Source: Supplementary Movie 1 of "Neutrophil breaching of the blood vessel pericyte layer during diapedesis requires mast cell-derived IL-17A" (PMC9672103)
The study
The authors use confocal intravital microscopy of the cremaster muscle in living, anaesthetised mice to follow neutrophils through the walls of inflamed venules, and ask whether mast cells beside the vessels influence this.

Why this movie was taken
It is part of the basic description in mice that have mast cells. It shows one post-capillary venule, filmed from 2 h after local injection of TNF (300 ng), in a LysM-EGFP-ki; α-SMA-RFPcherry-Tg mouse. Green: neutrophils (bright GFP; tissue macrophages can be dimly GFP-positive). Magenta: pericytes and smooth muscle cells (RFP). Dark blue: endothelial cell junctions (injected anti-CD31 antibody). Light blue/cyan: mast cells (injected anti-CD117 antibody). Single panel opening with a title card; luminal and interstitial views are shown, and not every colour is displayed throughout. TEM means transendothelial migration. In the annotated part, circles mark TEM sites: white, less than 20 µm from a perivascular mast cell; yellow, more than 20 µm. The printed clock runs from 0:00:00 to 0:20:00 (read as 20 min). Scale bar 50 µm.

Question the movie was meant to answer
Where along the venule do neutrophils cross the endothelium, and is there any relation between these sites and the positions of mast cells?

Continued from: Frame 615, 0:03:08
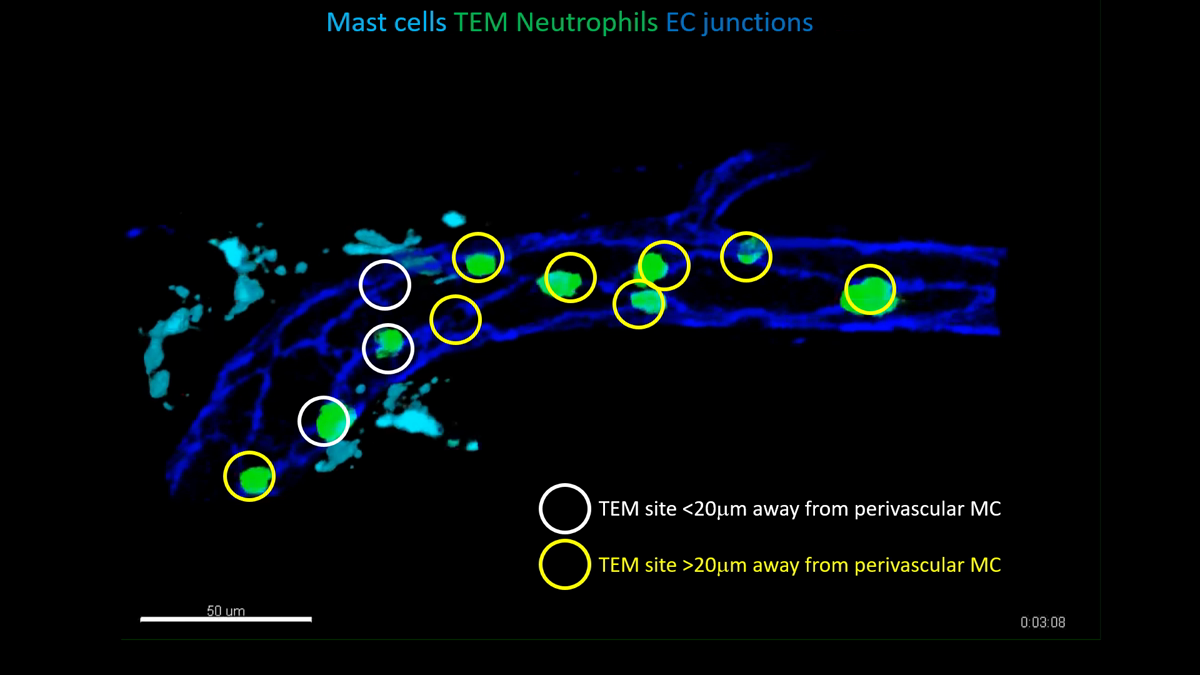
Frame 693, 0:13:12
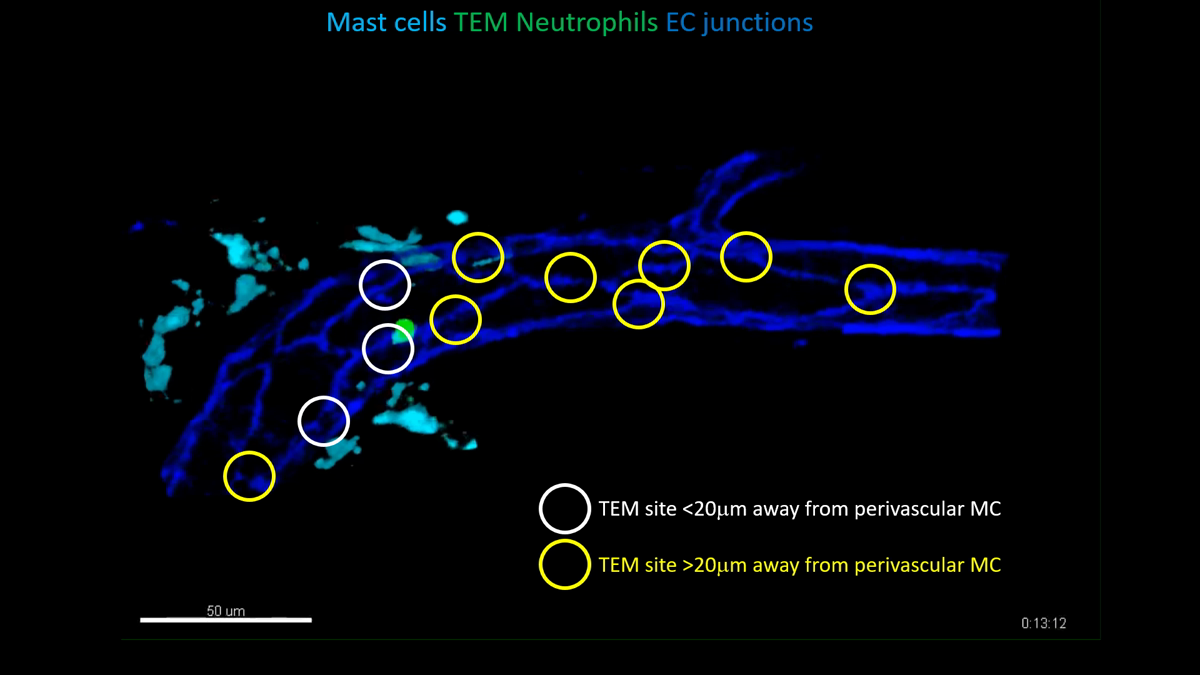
Neutrophils finish crossing the endothelium along the straight stretch within about 8 min of the restart, and the later crossings are at or near the bend. The farthest site empties by 4.5 min, four more distant sites by 6 min, and the remaining early ones by 8-9 min. The two empty sites both fill at about 7 min, one near a mast cell and one farther away, confirming that they marked later crossings, and clear again by 11-12 min. Each neutrophil is thus shown for roughly 4-8 min, in line with the ~6 min that TEM takes in other TNF-stimulated cremaster venules (PMC6303217), at near and far sites alike. A near-mast-cell site empties by 5.5 min and holds a neutrophil again by just over 9 min. This is probably a second cell using a route loosened or chemokine-marked by the first, though the same cell could have been shown twice.

Shape changes support passage through the junctions: one neutrophil on the straight stretch spreads toward the bend before it is lost at 8 min, and another stretches along the wall beside a mast cell. The cell at the reused site shrinks and shifts but is still there at 13 min. Only selected cells are displayed, so disappearance probably means TEM has ended rather than departure into tissue. CD31 borders look continuous afterwards, suggesting any openings reseal. Reuse beside a mast cell hints at local influence, but one example cannot establish it.

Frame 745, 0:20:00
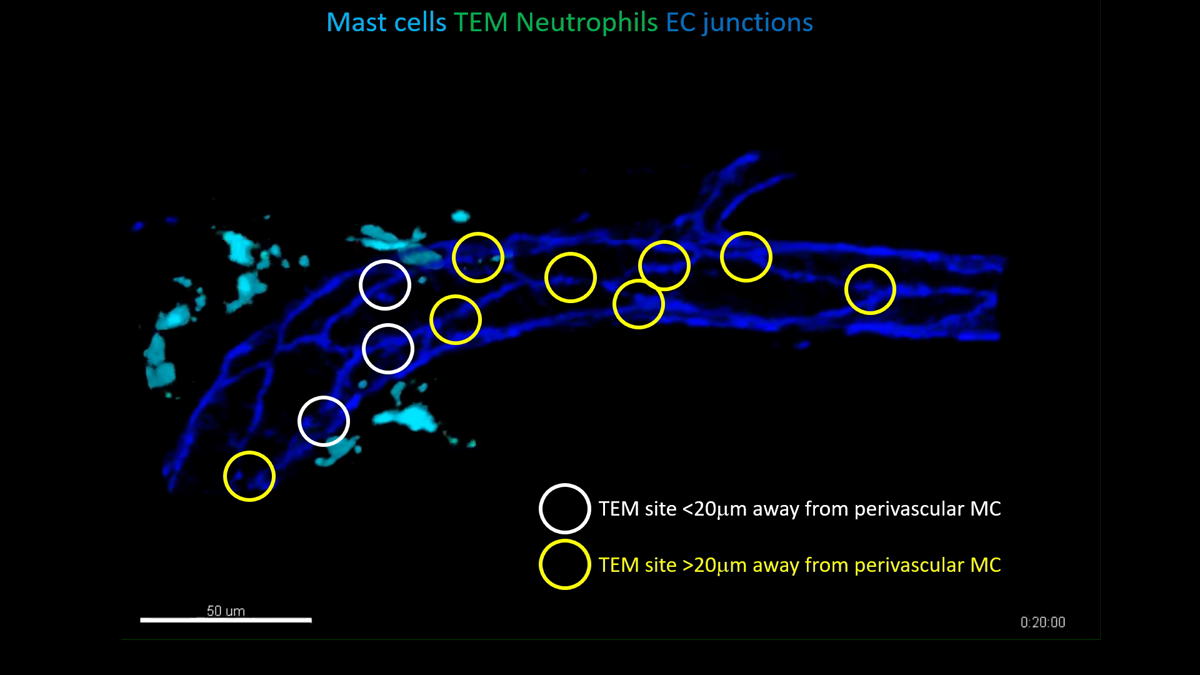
Neutrophils finish the last crossing shown, at the reused site beside a mast cell on the inner side of the bend. The small body left there at 13 min is not the end of it: at 14 min, in one step, a neutrophil with more than twice its area, nearly 9 µm wide, lies roughly 7 µm away inside the marked site. It spreads further by 15 min, with a short extension pointing back, and is gone by 16:07. Probably a narrow part lay in the junction before the rest of the body followed, although a second cell arriving is equally possible, so the case for reuse stays suggestive.

No selected neutrophil appears afterwards, and the CD31 borders there look intact, consistent with brief openings that reseal. This does not show that crossing has stopped in the vessel.

Over 20 min, crossings were therefore spread along the venule, three near mast cells and eight farther away. Mast cells flank about a third to two-fifths of the wall, so an even spread would put roughly four of eleven beside them. Mast-cell proximity is not required for TEM, but one vessel cannot exclude a local or diffusible mast-cell influence.

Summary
TNF-activated venular endothelium holds neutrophils, which crawl, cross between endothelial cells, and then pass the basement membrane and pericytes into tissue. Here, neutrophils already lined the whole segment when their channel appeared at time zero, and the lumen stayed well stocked to 1:54, so late steps rather than supply probably limited exit. Cells emerged at the outer bend among mast cells by 0:05, formed a cluster by 0:12 and spread into the tissue from 0:16. Others emerged along the straight stretch, one nearly detached by 0:28 more than 50 µm from any labelled mast cell, another clear of the wall by 0:39 over 100 µm away. Exits continued both near and far. Protrusion was quick and often reversible, but release was slow: a far-end cell out by 1:31 was still attached at 1:54. By 1:43-1:54 most exits were stalled. One GFP-positive cell beside an inner-bend mast cell stayed in place from time zero and may be a macrophage.

After the clock restarted, selected neutrophils crossed the endothelium at eleven marked sites. Nine were occupied by 1 min and all eleven had been used by about 7 min, each cell being shown for roughly 4-8 min; the last was gone by 16:07. CD31 borders looked continuous afterwards.

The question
The movie answers this partly. Neutrophils crossed on or near CD31 borders along most of the venule: eight sites lay beyond 20 µm from a perivascular mast cell and three within it (annotated frames, 0:01 to 0:20:00). About a third to two-fifths of the wall's projected area lies within 20 µm of a labelled mast cell, so an even spread predicts about four of eleven; three is neither clustering nor convincing avoidance. Mast-cell contact is therefore not required for crossing, and another movie of the study marks crossings along a venule in a mast-cell-deficient mouse too. Two "far" sites at the bend look just under 20 µm away in projection, so depth or the definition of perivascular matters. The unannotated exits (0:12, 0:28, 1:31) show outer-wall breaching near and far, not endothelial crossing sites. Diffusible mast-cell signals remain possible.

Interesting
First, neutrophils stall part-way out of the outer wall, as a head on a neck at the outer bend (1:18 to 1:33, then withdrawn) and as an attached body at the far end (1:31 to 1:54). The outer layers may limit exit by holding the cell's rear. I am fairly confident of the stalling, less so of its cause; a 20-min exit at the inner bend (1:01 to 1:22) cannot be counted, because another cell overlapped it. Label laminin or collagen IV, and block β1 integrins or myosin II.

Second, the outer-bend pericyte gap is used repeatedly (0:12, 0:51, 0:57), yet no marked TEM site lies there. Neutrophils may cross elsewhere and crawl beneath pericytes to a permissive gap, as described in TNF-stimulated cremaster (PMC6303217); mast cells lie beside this gap, and another movie of the study shows a pericyte exit hotspot near a mast cell, so any mast-cell influence may act at this later step. Reuse is likely, but the route is unproven, because those cells could have crossed before recording. Photoconvert single neutrophils in the lumen and track them in 3D.

Third, a TEM site beside an inner-bend mast cell empties by 5.5 min and is occupied again at about 9 min. The first cell may leave a loosened junction or chemokine. Confidence is low, since it may be one cell. Use sparse multicolour neutrophil labelling, and compare mast-cell-deficient mice.

